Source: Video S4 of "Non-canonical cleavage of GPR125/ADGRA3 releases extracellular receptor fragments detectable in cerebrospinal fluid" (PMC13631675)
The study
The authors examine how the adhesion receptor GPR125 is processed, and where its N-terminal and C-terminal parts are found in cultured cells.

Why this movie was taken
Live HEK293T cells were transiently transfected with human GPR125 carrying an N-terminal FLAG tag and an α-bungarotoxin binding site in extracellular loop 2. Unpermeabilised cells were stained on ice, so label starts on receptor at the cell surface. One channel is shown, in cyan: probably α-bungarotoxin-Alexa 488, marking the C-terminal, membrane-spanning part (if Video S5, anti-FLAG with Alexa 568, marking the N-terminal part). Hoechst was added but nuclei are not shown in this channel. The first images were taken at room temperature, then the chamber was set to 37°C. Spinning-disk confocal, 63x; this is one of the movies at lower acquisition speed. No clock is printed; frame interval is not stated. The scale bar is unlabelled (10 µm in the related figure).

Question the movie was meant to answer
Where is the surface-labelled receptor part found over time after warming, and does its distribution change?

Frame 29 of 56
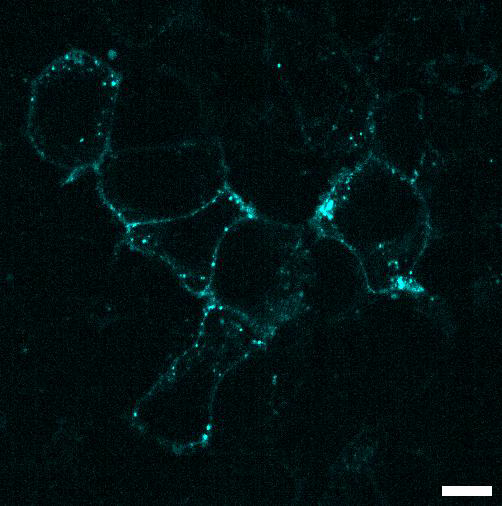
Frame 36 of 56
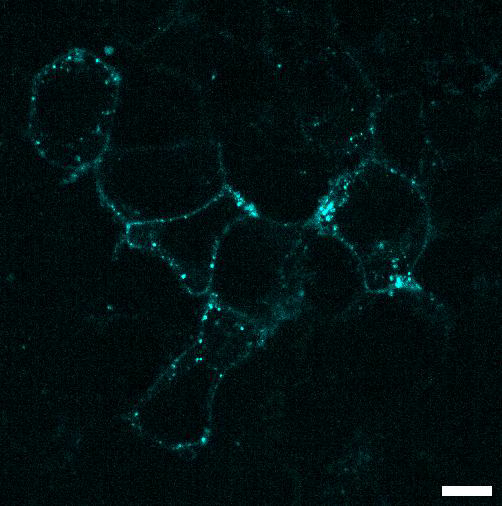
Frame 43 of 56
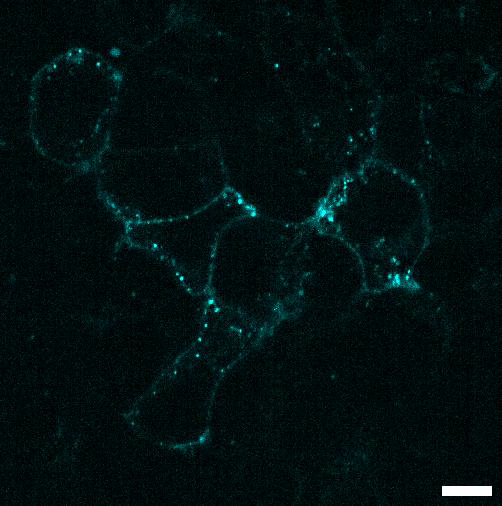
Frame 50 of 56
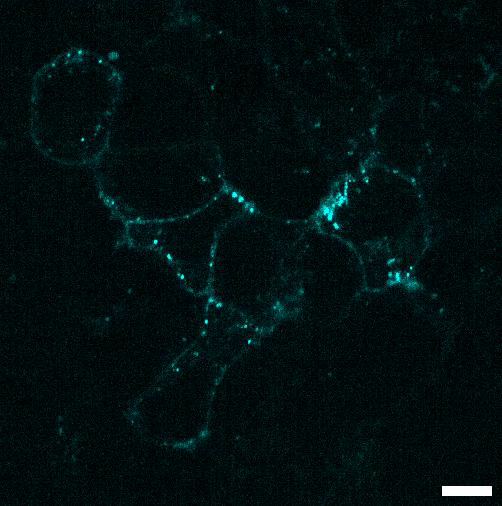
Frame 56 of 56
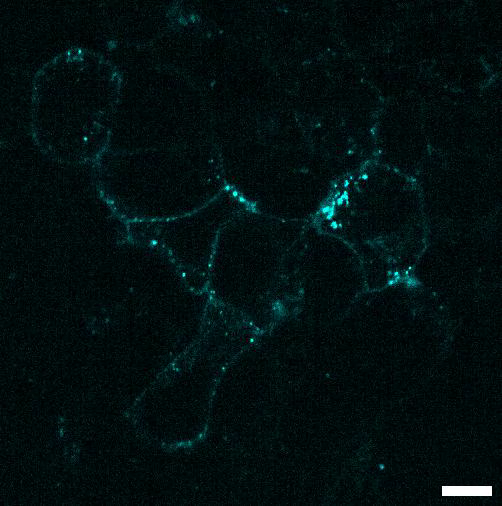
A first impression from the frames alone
A receptor-rich membrane patch resolves into an outer hazy strand and an inner row of puncta that coarsens into large, partly elongated clusters. Seen: a compact clump at the cell's corner spreads along the edge, shows a darker gap by about frame 43, and ends as a few coarse, elongated clusters on the nuclear side with a weaker hazy strand outside. The notes report FLAG in the inner clusters and little in the outer strand. Inference: receptor carrying both parts may be taken up or clustered selectively, leaving membrane-spanning part without its N-terminal part at the surface. The coarsening could be endosome fusion, or deep membrane folds closing. Alternative: FLAG antibody crosslinking clusters and internalises the receptors that carry it. This bears most directly on whether the two parts travel together, and the background does not explain it.

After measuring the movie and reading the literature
Labelled receptor moves inward and forms clusters
In one patch of one cell, surface-labelled receptor shifted about a micrometre inward from a fading edge strand to bright clusters carrying both labels; the two labels already differed in position at the first frames, and whether the clusters are inside the cell, and why they form, is untested.

What cannot be settled comes first. There is no z-stack, surface quench, endosome marker or antibody-free label, and Figure 2, which shows this experiment, was not available. So the place of the clusters relative to the surface, and their cause, are untested. The account rests on one patch of one cell.

What is seen: the cell begins with a labelled edge line and a bright clump just inside one corner. By the end that line is faint and most label lies in irregular clusters nearer the nucleus. The inner-to-outer bungarotoxin ratio rises from 0.82 to 2.53 while the field loses about half its signal, and a gap is measurable at frame 43. The change starts by frame 15, earlier than the reader said, and part of it is inward movement of the edge. Coarsening is not established: object size is irregular, and spot count and shape have no trend.

The FLAG movie of the same field shows that inner clusters carry both labels. The outer strand carries less FLAG for its bungarotoxin late on, 0.42-0.55 against about 1.3. The inequality was present at frame 2, so it was not created by the rearrangement, although the outer strand does become poorer in FLAG. Pooled brightness classes and nuclear-distance profiles do not show the late difference, so this claim is moderate. FLAG lies about 3 pixels further in at both start and end.

In the patch, bungarotoxin seems to follow FLAG inward. This is not general: over the left-hand cells, the share of FLAG puncta with bungarotoxin falls from 0.67 to 0.50, as expected from the separation the authors report.

Uptake and clustering is the likeliest account, probably helped by two antibody layers. Crosslinking drives other receptors inside, and N-terminal antibodies affect GPR133. A changing section through folded or sloping membrane is a serious rival: this cell's nucleus section shrinks by 40%, and one or two others also shrink.

The second field has a FLAG-poor rim beside mixed puncta, but not the two strands. The source text already says that the C-terminal part stays mainly at the membrane and shares some vesicles with the N-terminal part. What is left is a local example, with the caution that the starting overlap looks incomplete here. Interest is low.

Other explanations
1. Sloping or folded surface membrane with cell shape or height change (about 0.25). For: hazy widening; nucleus section down 40% and indented. Against: round double-labelled clusters near the nucleus and a detached one by about frame 46. Would not by itself alter FLAG/BTX. May coexist with uptake; untested without z.
2. Selective uptake of receptor carrying both parts, independent of antibody, leaving FLAG-free C-terminal part at the edge (about 0.12). For: outer ratio 0.42-0.55 against inner about 1.3 late, and the outer strand falls from 0.55-1.29. Against: the labels already differed in position at frame 2; inner ratio also falls; zone-level FLAG excess (FLAG in/out over BTX in/out) narrows from 1.39/0.82 to 3.27/2.53 (1.7 to 1.3); whole-patch brightness classes show no late difference (1.14-1.18). NTF shedding from the edge would give the same fall. Antibody-free test not available.
3. Endosome fusion as cause of coarsening: cannot tell.
4. Global channel offset, bleaching or scaling as cause of the BTX redistribution: rejected. A sub-2-px offset or motion between channels within the patch early is not excluded, and ratios are uncalibrated (8-bit, compressed, clipped).

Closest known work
Nearest, opened in parts: PMC13631675 (source). Same data; reports ncCTF with ncNTF in some vesicles and ncCTF mainly at the membrane. Left as new: only the local description of one patch (two strands, FLAG leading, partial initial overlap).
PMC9133650, opened in parts: N-terminal antibodies raise GPR133 signalling in HEK293T cells, with antibody-induced fragment dissociation tested; different receptor, no patch imaging seen.
PMC3934987, opened in parts: crosslinking by biotin-bungarotoxin and streptavidin dots induces clathrin-dependent acetylcholine receptor endocytosis; different receptor and crosslinker.
PMC4700114, opened in parts: crosslinking on ice then warming redirects several receptors to lysosomes; different receptors.
PMC12300799, abstract only: latrophilin fragments behave as independent surface proteins.

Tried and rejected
Whole-field channel shift (0,0). Bleaching (inner BTX rises while field falls). Whole-field focus drift: not the main cause, since most nuclei keep much of their area, but two others fall strongly or disappear. Pooled brightness-class ratios showed no strand difference late: this goes against the ratio claim, which rests on the position-based profiles. Nuclear-distance profiles also did not show a FLAG-poor outer strand late (frame 56 outer bins B 77, 67, 55; R 80, 68, 55), probably blurred by the indented nucleus and mixed directions. Spot count and eccentricity: no coarsening trend.

